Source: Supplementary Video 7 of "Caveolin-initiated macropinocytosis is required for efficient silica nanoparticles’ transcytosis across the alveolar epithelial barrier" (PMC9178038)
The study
The authors add fluorescent amorphous silica nanoparticles, which form agglomerates, to cultured human alveolar epithelial cells and use several kinds of microscopy to study how the cells handle them.

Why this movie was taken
It is the drug-treated counterpart of a movie of cells transfected with the same marker. Live A549 cells (human lung epithelial line), transiently transfected with GFP-Rab6A, were given particles on their apical side in the presence of blebbistatin, a myosin II inhibitor. Green is GFP-Rab6A, a trans-Golgi-associated marker linked to vesicles destined for exocytosis; red is the fluorescent particles. Imaging is TIRF at the basolateral side, next to the coverslip, with illumination reaching less than 250 nm into the cell. There is one panel. The printed clock runs from 00:00 to 01:55 (read as min:sec, as in the companion movies) over 24 frames, about 5 s apart. Scale bar 2 µm.

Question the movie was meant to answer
How do the Rab6A-labelled structures and the particles behave over time near the base of the cell when myosin II is inhibited?

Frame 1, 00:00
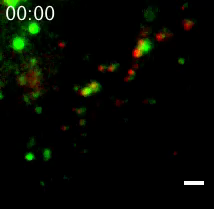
Near the base of a living A549 cell, Rab6A-bearing carriers and silica particles that were added at the apical side now lie in the same thin layer, less than 250 nm above the coverslip. Rab6A is a small GTPase that, from other work, recruits motors and tethers to carriers leaving the trans-Golgi; kinesins move these along microtubules to the plasma membrane, where they dock and fuse. Myosin II helps pinch Rab6 carriers off the Golgi, and with cortical actin it can also shape movement and release at the membrane. Blebbistatin blocks its motor activity, so the movie asks whether carriers and particles still arrive, move or disappear here.

At the start, the cell holds discrete Rab6A structures, several about 1 µm across and so probably large or clustered compartments rather than single small vesicles. Some carry no obvious particle signal, while others overlap or abut agglomerates; a few particles appear to lack Rab6A. Many pairs show the same sideways displacement between particle and Rab6A, so a channel offset may make shared compartments look merely adjacent, and signal bleed-through could mimic overlap. Particles at this depth are consistent with transport through the cell, but one frame cannot show their route, motion or exocytosis.

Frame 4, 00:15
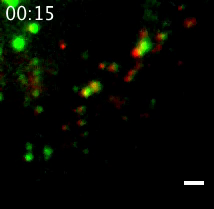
Blebbistatin has not frozen the base of the cell: the large compartments hold their place over these 15 s, while smaller ones still move or vanish. An isolated Rab6A spot on the particle-rich side is gone by 00:05 and does not return, leaving only faint particle signal near its site. It may have fused with the plasma membrane, but no spreading flash is visible, and moving deeper or a fast microtubule run between frames would look the same. In the Rab6A pair well away from the agglomerates, a dim Rab6A spot about 1.4 µm from one compartment brightens more than twofold and lies about 1.1 µm away by 00:10, so a small carrier is probably descending and approaching.

Near the large Rab6A-particle cluster, a dim agglomerate swings around its brighter neighbour and separates by 00:15, shifting roughly 1.5 µm. That slow displacement, about 0.1 µm/s, suggests tethered or intermittent motion; Rab6 vesicles in HeLa cells run at 1.2-1.7 µm/s [PMC7710357]. Weak particle signal also shows from 00:10 at the edge of a bright, stationary Rab6A compartment, perhaps a particle touching it, although bleed-through from so bright a compartment is possible. The persistent large compartments are perhaps docked or confined, but without untreated cells here this cannot be attributed to myosin II inhibition.

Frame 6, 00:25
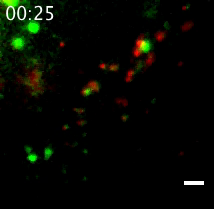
Particles and Rab6A partly part company at the cell base, so sharing a site need not mean travelling together. In the central pair of Rab6A-particle structures, Rab6A dims while the particle signal stays, and the agglomerate beside the large cluster loses most of its Rab6A by 00:20. Rab6A falls in that same 5 s step on most particle-bearing structures and in the haze near the large compartments, but not in the isolated Rab6A pair. So broad a drop is partly a change in how this region is illuminated, or in its depth, although simple retreat should have dimmed the particles too. Beyond that shared drop, Rab6A may be leaving some membranes, as Rab GTPases do after GTP hydrolysis, or separate carriers may have moved away. Several small Rab6A spots also vanish within 5 s, without a visible fusion flash.

The dim agglomerate beside the cluster keeps creeping around the large Rab6A compartment, covering about 1.5 µm in 10 s and slowing in the second step. Particles therefore still move with blebbistatin present, perhaps by hindered microtubule transport or along a tethering membrane. The weak particle signal at the edge of the bright stationary compartment has faded by 00:20, so any contact there was brief.

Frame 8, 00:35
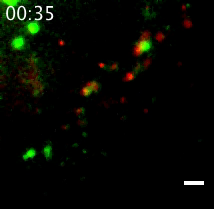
Rab6A compartments without obvious particle signal also remain mobile while holding onto their neighbours. In the isolated pair well away from the agglomerates, the small Rab6A body beside one compartment had stayed about 1 µm off; it closes the gap by 00:30, pressing against the compartment's side, and a lobe protrudes from the opposite flank at 00:35. Over the same 10 s the compartment shifts about 0.5 µm. If the lobe is the same body, the small carrier has docked and swung around, so this is probably tethering or a membrane bridge rather than completed fusion, perhaps with a microtubule motor tugging on one lobe.

A small Rab6A-positive particle spot below the central structures fades in both channels over two steps, without spreading. Its joint loss suggests a shared carrier retreating deeper, though release into the space beneath the cell remains possible. The agglomerate creeping beside the large cluster loses about two-thirds of its signal and then partly recovers, so dimming alone cannot mean exocytosis.

Rab6A partly returns in the central pair, which weakens my earlier suggestion of lasting Rab loss there.

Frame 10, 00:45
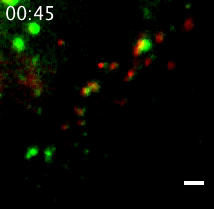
Particle agglomerates still reach the cell base with myosin II inhibited, and not every one brings detectable Rab6A. A particle structure about 0.7 µm across appears by 00:45 beside the large cluster, where only a faint spot lay about 0.8 µm away at 00:35. Its emergence within 5 s fits descent into the illuminated layer, perhaps in a late endosome or lysosome, or a short sideways step by that faint spot. A particle already outside the cell cannot be excluded, so this is arrival at the base, not exocytosis.

The agglomerate below the cluster, compact at 00:30-00:35, again shows the two lobes it had earlier, about 0.8 µm apart at 00:40, with the outer lobe fainter by 00:45. It is probably two touching compartments that turn or slide past each other. Particle signal on the cluster's flank facing away from that agglomerate dims over both steps, probably retreating deeper, although it has recovered before. The agglomerate that crept around the cluster has stopped beside it and keeps its brightness.

The large Rab6A compartments stay put, and the isolated pair's smaller lobe keeps its new flank, consistent with a tether.

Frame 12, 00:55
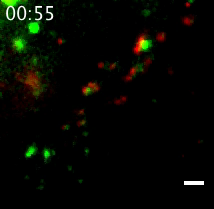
Rab6A and particle signal rise and fall independently at the cell base, so their association looks dynamic. Below the large cluster, a Rab6A patch that had flickered in the gap between agglomerates at 00:25 and 00:35 builds again from 00:50 to 00:55, where a dim particle has faded. A Rab6A carrier or tubule is probably dipping into the layer there repeatedly, rather than Rab6A loading onto the particle's membrane. The central pair loses Rab6A over both steps while its particle signal first rises and then falls. Many other structures lose Rab6A in the same steps, so small changes in depth or illumination explain this better than a change in the pair itself.

Farther out beyond the cluster, particle signal grows beside a Rab6A spot that is fading, perhaps as a shared carrier turns. The Rab6A-poor particle on the cluster's outer side nearly vanishes by 00:55 and its remnant lies about 0.6 µm away. It probably moved deeper, since a released particle trapped beneath the cell should stay illuminated, although it could diffuse away.

Particle signal on the cluster's flank strengthens again, so the earlier dimming was not lasting loss.

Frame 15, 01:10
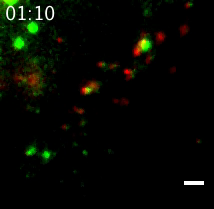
Particles keep moving slowly along the cell base with myosin II inhibited. The agglomerate beyond the large cluster creeps toward it by roughly 0.9 µm in 15 s, advancing at every step. About 0.06 µm/s is well below an uninterrupted kinesin or dynein run, so its compartment is probably dragged, tethered or only intermittently pulled along microtubules.

Below the cluster, the Rab6A patch persists through 01:05 but breaks into faint remnants by 01:10, while the adjoining two-lobed agglomerate rearranges and keeps Rab6A along one flank. Because the patch has come and gone here before, it is probably a carrier or tubule dipping in and out of the layer; no spreading flash marks fusion. The dim Rab6A-poor doublet farther in blends into one at 01:00 and then separates, as expected for touching compartments.

The particle on the cluster's outer side is still faintly there and flickers, so its dimming was retreat within reach of this layer rather than departure. The large Rab6A compartments still hold their places.

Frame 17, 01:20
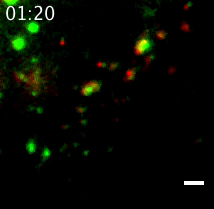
Rab6A signal rises together on several structures at the cell base, without a matching rise in the particles. By 01:20 it has strengthened on the central pair, the two-lobed agglomerate, the agglomerate just beyond the large cluster and a large compartment without obvious particle signal, but not on the isolated Rab6A pair. Separate compartments would hardly recruit Rab6A in one 5 s step, so a change in how the GFP is illuminated or a slight regional change in depth is the simpler reading. A focus shift alone should have lifted the particles as well.

The dim Rab6A-poor doublet fades sharply by 01:15 and leaves faint remnants, while a small particle spot appears nearly 2 µm away by 01:20. One part may have moved there while the rest retreated deeper, but the link is unproven and no release is visible.

One compartment of the isolated Rab6A pair has a faint extension that changes sides and forms a short tail by 01:20, perhaps a tubule pulled by microtubule motors. The creeping agglomerate beyond the cluster has stopped advancing and edges back slightly, which fits intermittent transport.

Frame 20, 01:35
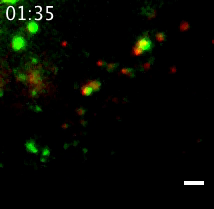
Rab6A membranes and particle agglomerates are still being remodelled at the cell base under blebbistatin, while the large compartments barely travel. In the isolated Rab6A pair, the short tail is gone by 01:25, a broad lobe appears beside the same compartment at 01:30, and by 01:35 it is a distinct bead about 0.8 µm away. That could be a carrier pinching off or a separate one docking. The partner compartment also elongates, as if its membrane is being pulled.

The two-lobed agglomerate below the cluster holds until 01:25, then dims, shifts about 0.6 µm and stretches, with particle signal at one end and Rab6A trailing. Its compartments have probably turned or partly risen.

The particle on the cluster's upper flank is lost by 01:35 as another appears about 2 µm away at a faint Rab6A patch. A motor-driven run could link them, but this is unproven. A shared Rab6A-particle spot vanishes by 01:30 without a spreading flash, whereas a Rab6A-poor particle nearly disappears and recovers, again showing that dimming is not proof of release.

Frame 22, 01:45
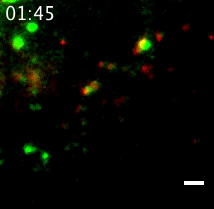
Membranes at the cell base are still stretching and separating under blebbistatin. The two-lobed agglomerate below the cluster is drawn into a thin strand about 1.5 µm long by 01:40, with particle signal at one end and Rab6A at the other, then leaves only faint remnants. Microtubule motors pulling on a tubule could do this, with the strand breaking or rising afterwards; no flash marks fusion.

Close by, particle signal elongates, splits into two lobes and enlarges by 01:45, and another patch about 1 µm long strengthens farther below, so particles still enter this layer, directly from above or by sideways movement. In the particle-Rab6A spot below the central pair, the particle stretches and draws slightly away from Rab6A, as separately moving neighbours would.

In the isolated Rab6A pair, the bead gives way to a tapered tail, so I now doubt it pinched off as a free carrier. The larger partner extends toward its neighbour, with a very faint link supporting a membrane tether.

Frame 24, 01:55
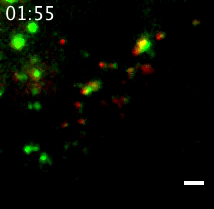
Rab6A membranes and particles are still joining and leaving the cell base as the movie ends. Within the diffuse particle haze beside the large Rab6A compartments, which is probably material lying deeper, a compact Rab6A spot emerges by 01:50 and sharpens by 01:55 while local particle signal weakens, as if a separate Rab6A compartment came down. Below the large cluster, a Rab6A-particle spot reappears where the strand left remnants, so that compartment had probably risen rather than been lost.

A particle beyond the cluster moves about 1.1 µm outward, mostly in the last step, and shows Rab6A by 01:55, unless another carrier replaced it. Several Rab6A-poor particles vanish without a flash. The central pair gains a thin Rab6A extension, probably a tubule, and the isolated pair's larger partner forms a side lobe.

Blebbistatin therefore leaves slow movement, arrival and loss possible here, while large compartments stay put. Exocytosis remains unproven, and myosin II's contribution needs the untreated comparison.

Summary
In A549 cells, Rab6A marks membrane carriers that, from other work, leave the trans-Golgi and travel along microtubules to dock and fuse at the plasma membrane. From 00:00, Rab6A structures and apically added silica share the thin layer above the coverslip, some overlapping and others apart. Under blebbistatin, the large Rab6A-particle cluster and the central pair stay within about 0.5 µm of their starting places through 01:55. Smaller structures stay mobile: a dim agglomerate creeps around the cluster at about 0.1 µm/s and then stops (00:00–00:35), another advances at about 0.06 µm/s and stalls (00:55–01:20), and particles appear at the base (00:45, 01:45). In the isolated Rab6A pair, a small carrier comes into contact with one compartment by 00:30, and lobes and tails then form and retract, while a two-lobed agglomerate stretches into a strand by 01:40. Many spots vanish, but several return, so small depth changes probably explain much of the flicker. Rab6A also falls (00:20) and rises (01:20) on many structures at once without the particles following, so those steps say little about Rab6A recruitment. Slow, intermittent or tethered microtubule transport would fit, though microtubules are not labelled. No spreading fusion flash is seen.

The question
The movie answers it partly. With myosin II inhibited, large Rab6A compartments and the main cluster barely travel (compare 00:00, 00:35 and 01:55), while smaller Rab6A structures and agglomerates creep, reshape, arrive and disappear (00:15, 00:45, 01:10, 01:40–01:55). Rab6A and particles often sit together but brighten, fade and move partly independently (00:20, 00:55, 01:45), so proximity does not establish a shared carrier. In the companion movie without the inhibitor, the two prominent particle-Rab6A pairs typically step 1.0–1.2 µm every 5 s, up to 3 µm, and range about 7 µm from their start. Here the main cluster, central pair and neighbouring agglomerate typically step about 0.1 µm, and the most mobile repeatedly tracked agglomerate about 0.3 µm. That supports reduced movement under blebbistatin, as the authors conclude, but it compares one recording of each, with possibly different structures, and gives no measure of drug efficacy. Whether release is blocked remains open: disappearance within a 5 s interval could be fusion, lateral movement or retreat upward.

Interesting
First, Rab6A compartments about 1.2 µm across, some without obvious particles, stay at the base throughout. They could be Golgi-derived compartments, lysosome-related organelles, which Rab6 carriers reach in melanocytes [PMC5474736], or products of overexpression. I am confident of their persistence, but not their identity. Endogenous Rab6 staining with TGN46, LAMP1 and ABCA3 would help.

Second, many particles and Rab6A structures lie in a persistent band rather than scattered across the base. It could follow microtubules, adhesions or the cell margin; elsewhere, Rab6-dependent secretion occurs next to focal adhesions [PMC6605799]. I am fairly sure of the band, unsure of its cause. Paxillin and tubulin labelling, with a membrane marker, could distinguish these.

Third, the isolated Rab6A pair keeps exchanging lobes and tails (00:30–01:55), perhaps by microtubule pulling on tethered membranes. Blebbistatin itself may favour such tails, because blocking myosin II hinders fission of Rab6 membranes and leaves tubules at the Golgi [PMC5665954]. I am confident of the reshaping, only moderately of the mechanism. Light below 500 nm degrades blebbistatin and makes it phototoxic [PMC4886532], so GFP excitation could itself alter both inhibition and cell health. Faster imaging before and after nocodazole, with the photostable para-nitroblebbistatin, would test this.

